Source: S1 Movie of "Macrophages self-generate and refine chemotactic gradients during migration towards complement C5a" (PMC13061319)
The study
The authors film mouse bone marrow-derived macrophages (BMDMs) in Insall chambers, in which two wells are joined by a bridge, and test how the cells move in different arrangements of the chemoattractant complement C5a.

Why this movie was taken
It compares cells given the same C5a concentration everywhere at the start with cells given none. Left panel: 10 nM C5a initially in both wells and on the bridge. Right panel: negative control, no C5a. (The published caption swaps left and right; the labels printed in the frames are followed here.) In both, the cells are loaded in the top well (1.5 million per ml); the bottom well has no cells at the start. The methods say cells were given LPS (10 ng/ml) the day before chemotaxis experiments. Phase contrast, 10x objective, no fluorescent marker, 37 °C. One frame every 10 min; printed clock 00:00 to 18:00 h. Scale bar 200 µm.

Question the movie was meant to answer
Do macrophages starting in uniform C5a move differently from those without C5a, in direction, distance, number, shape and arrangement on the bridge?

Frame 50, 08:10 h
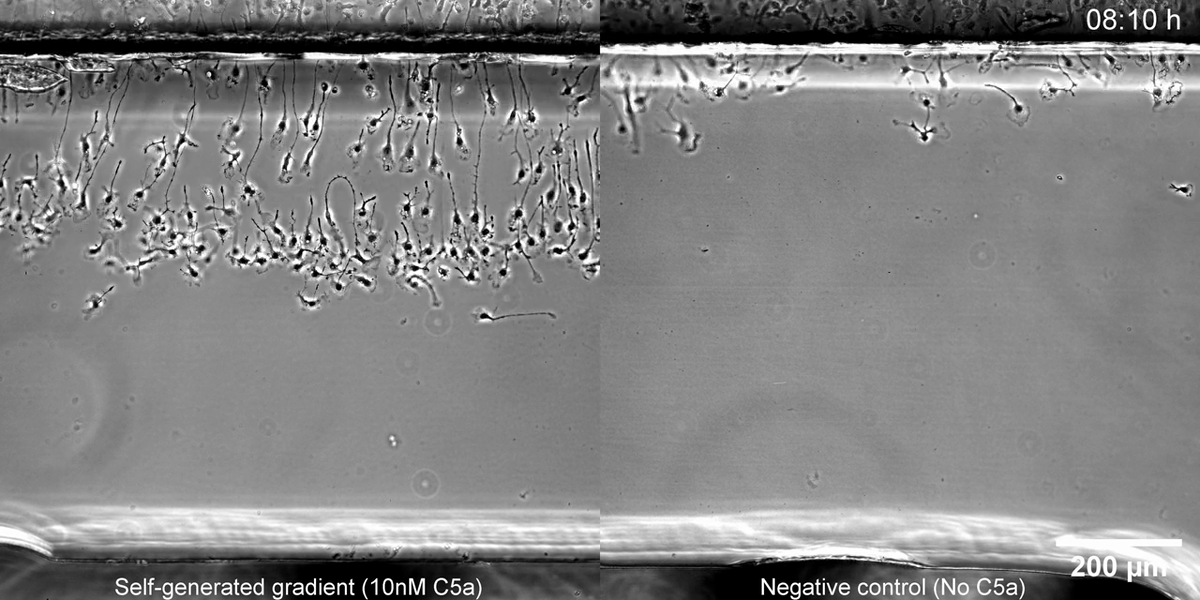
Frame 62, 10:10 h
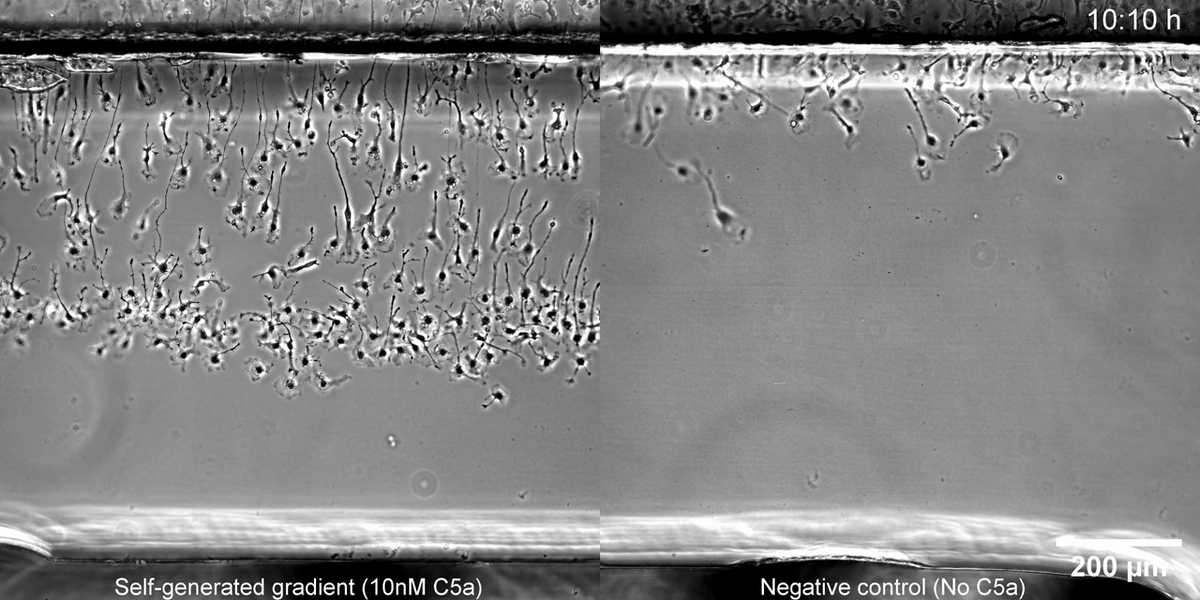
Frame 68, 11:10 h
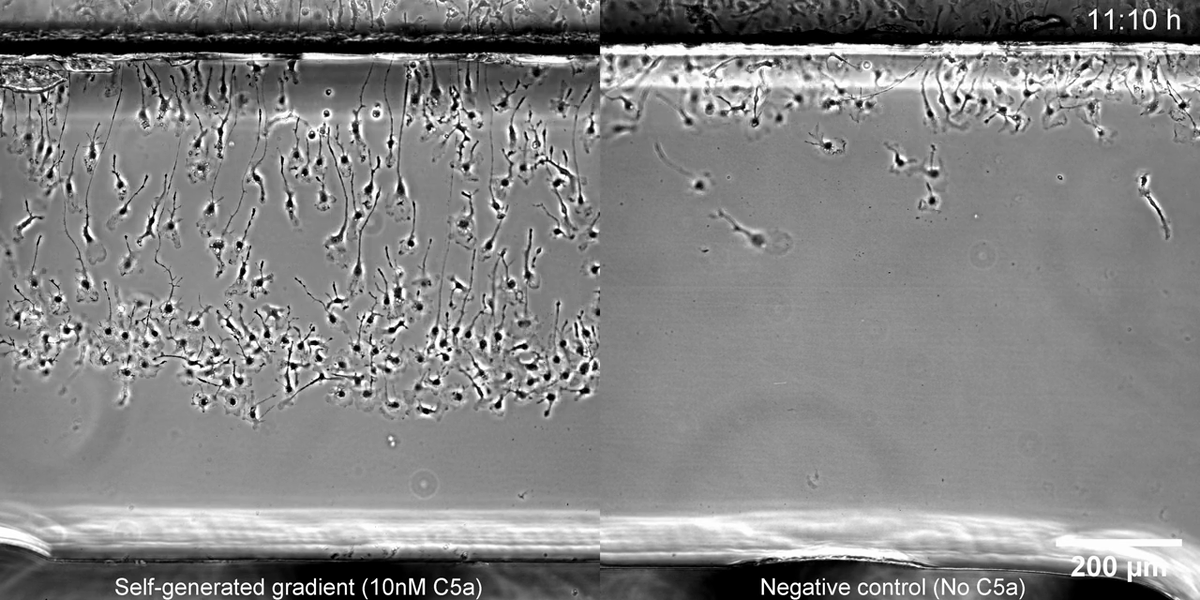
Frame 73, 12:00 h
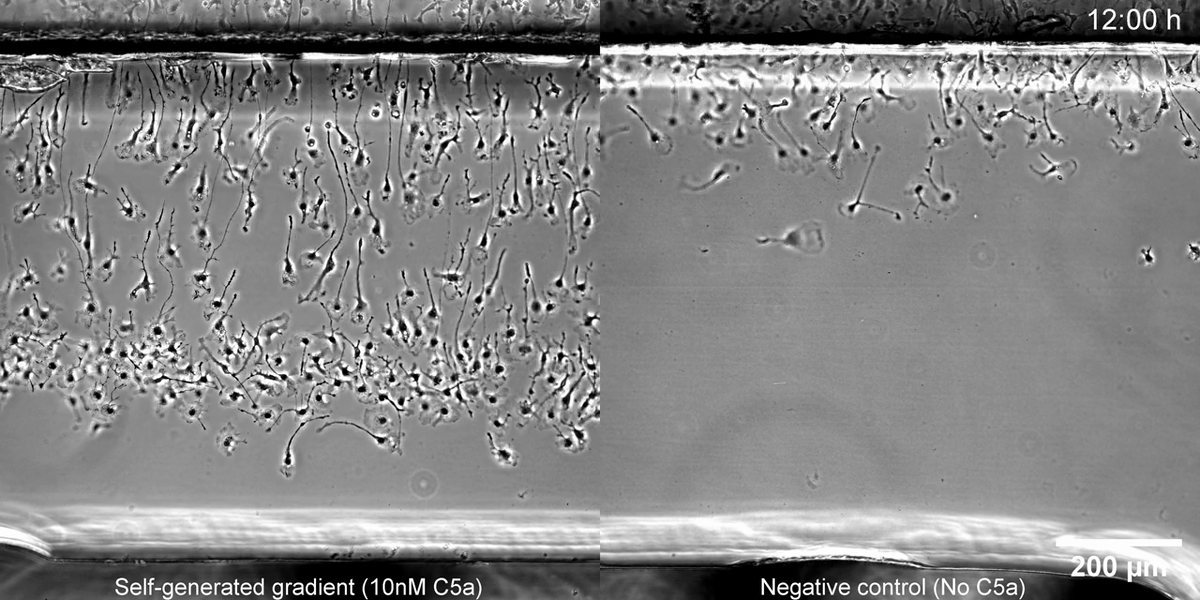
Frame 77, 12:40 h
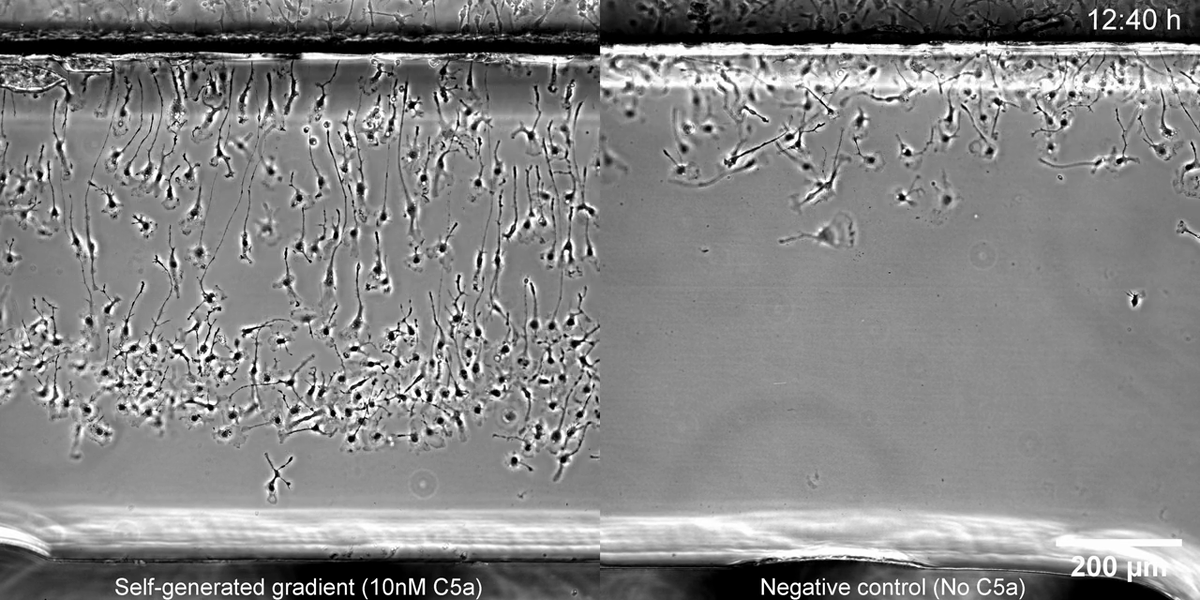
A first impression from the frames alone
Followers keep an outward heading behind the crest, where a self-made gradient should be weakest. Seen: from about 08:10 h to the end, cells well behind the crest mostly keep broad outward fronts and trailing tails, and drift outward, while control cells reach mixed headings. Known: in other self-generated gradients cells left behind the wave lose direction. Inference: C5a removal may be incomplete, crest cells may emit a second signal, or cells may keep their polarity or follow tracks. A simple model in which the crest removes all the attractant does not predict this.

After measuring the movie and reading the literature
Cells behind the crowd keep their heading
In one filmed chamber, macrophages far behind a moving crowd that eats its own attractant kept moving the same way as the crowd in about 19 of 20 moves, and in the later hours they steered straighter than the crowd itself; why is untested.

First, what is missing. No file shows active C5a behind the crest, or a blocker added after the crest has passed, so the cause is inferred. The main result comes from one C5a chamber and one control.

When macrophages clear C5a around themselves, a dense crest advances across the bridge. In Dictyostelium the crest takes essentially all attractant and cells behind wander (PMC4794234). The first reader saw that macrophages behind this crest still face outward.

Seen. From 08:10 h, cells 60-320 µm behind the crest have a heading index of 0.85-0.88 (86-119 tracks per bin) and 96-98% of their moves are outward; control cells score 0.22 (143 tracks), and 0.23-0.24 at matched density against 0.79-0.90. All 106 long follower tracks end further out. Places passed by the crest 8-10 h earlier still score 0.75. Where followers are crowded the index drops to 0.52.

Followers also steer better than crest cells, but only later. In frames 30-49 all zones score 0.75-0.79; by frames 62-73 followers reach 0.90-0.93 and the crest and its edge 0.47-0.77. Crowding, track swaps and arrival at the far well probably lower the crest's score. The order recurs in 2 of 6 other settings, late, and is reversed at 0.3 nM. Outward bias behind the front is present in 5 of 6, not at 100 nM.

The paper describes well-aligned front cells and decreased chemotaxis behind in the imposed gradient; late headings in that movie run the other way. Its model also keeps many followers directed late, though never better than the edge. So 'a simple model does not predict this' is only partly right.

Why? Followers that turned off course went outward again, while control cells did not (54 sideways and 72 backward steps). This argues for a live cue over polarity memory, but these are few and unchecked by eye. A calculation with measured positions and the paper's constants leaves a usable residual gradient behind the crest in 17 of 18 cases, yet one steeper in receptor terms than at the crest edge in only 8 of 18 and than mid-crest in 5 of 18. Labelled C5a is only partly depleted at 6 h. Residual C5a is thus the likely guide (about 70%); saturation of the front is less secure (about 45%), and is already described in simulation within a wave. A second signal from the crest is possible (12%) and untested.

What is left as new is a measurement: in this chamber the wave does not strip the cells behind it of guidance.

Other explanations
1. Second attractant from the crest (LTB4, ATP): about 12%. For: would give a live outward cue; the authors name it as possible. Against: a residual gradient suffices in most calculated cases. Untested.
2. Polarity memory alone: about 5%. For: followers are persistent. Against: turned followers go outward again; bias 8-10 h after passage is probably carried by cells that entered late (inferred from position and time, not traced cell by cell), and control cells leaving their well are not so biased.
3. Tails or tracks of earlier cells: about 6%. For: aligned vertical tails. Against: they give an axis, not a sign. Untested.
4. Repulsion by the crowded well: about 4%. Against: density behind the crest is flat, rising towards the crest; the most isolated followers are the most biased; control at matched density 0.23.
5. Tracking or drift artefact: about 2%. Against: near-zero sideways motion and a low control under the same code.
For the weaker crest bias, crowding, track swaps and arrival at the far end are real rivals to saturation and each probably contributes.

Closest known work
Nearest, opened by passages: PMC4794234 (Tweedy 2016), Dictyostelium and simulations of self-made gradients. Same: dense wave and attractant breakdown. Differs: cells behind the wave are undirected. Its simulations also say the very front cells saturate and drop back while those at the rear of the wave get a good signal and catch up; that is the proposed reason here, but within the wave and until depletion.
PMC13061319 (source, opened): see above.
Abstracts only: PMC7066204 (robustness and receptor saturation), PMC12403085 (mixed populations), PMC9395945 (dendritic cell persistence), PMC3355119 (CCR2 scavenging).
Left as new: a measurement that in one macrophage chamber cells up to 450 um behind the wave stay strongly directed for hours. 'Not found' rests on a few searches of open papers.

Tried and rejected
Loose detection picked up tails; threshold raised to 34. 'Bias is zero with time since passage': not found, though it fades to 0.75. 'Same as control at matched density': rejected. Persistence alone: disfavoured with and without a spacer frame. 'Followers always beat the crest': not kept; absent in frames 30-49, 2 of 6 other settings, reversed at 0.3 nM. 'Calculation explains the order': not kept, 8 of 18 cases against the edge and 5 of 18 against mid-crest. Not run: separate tracing of late entrants; hand check of turned followers; PMX-53 movie.

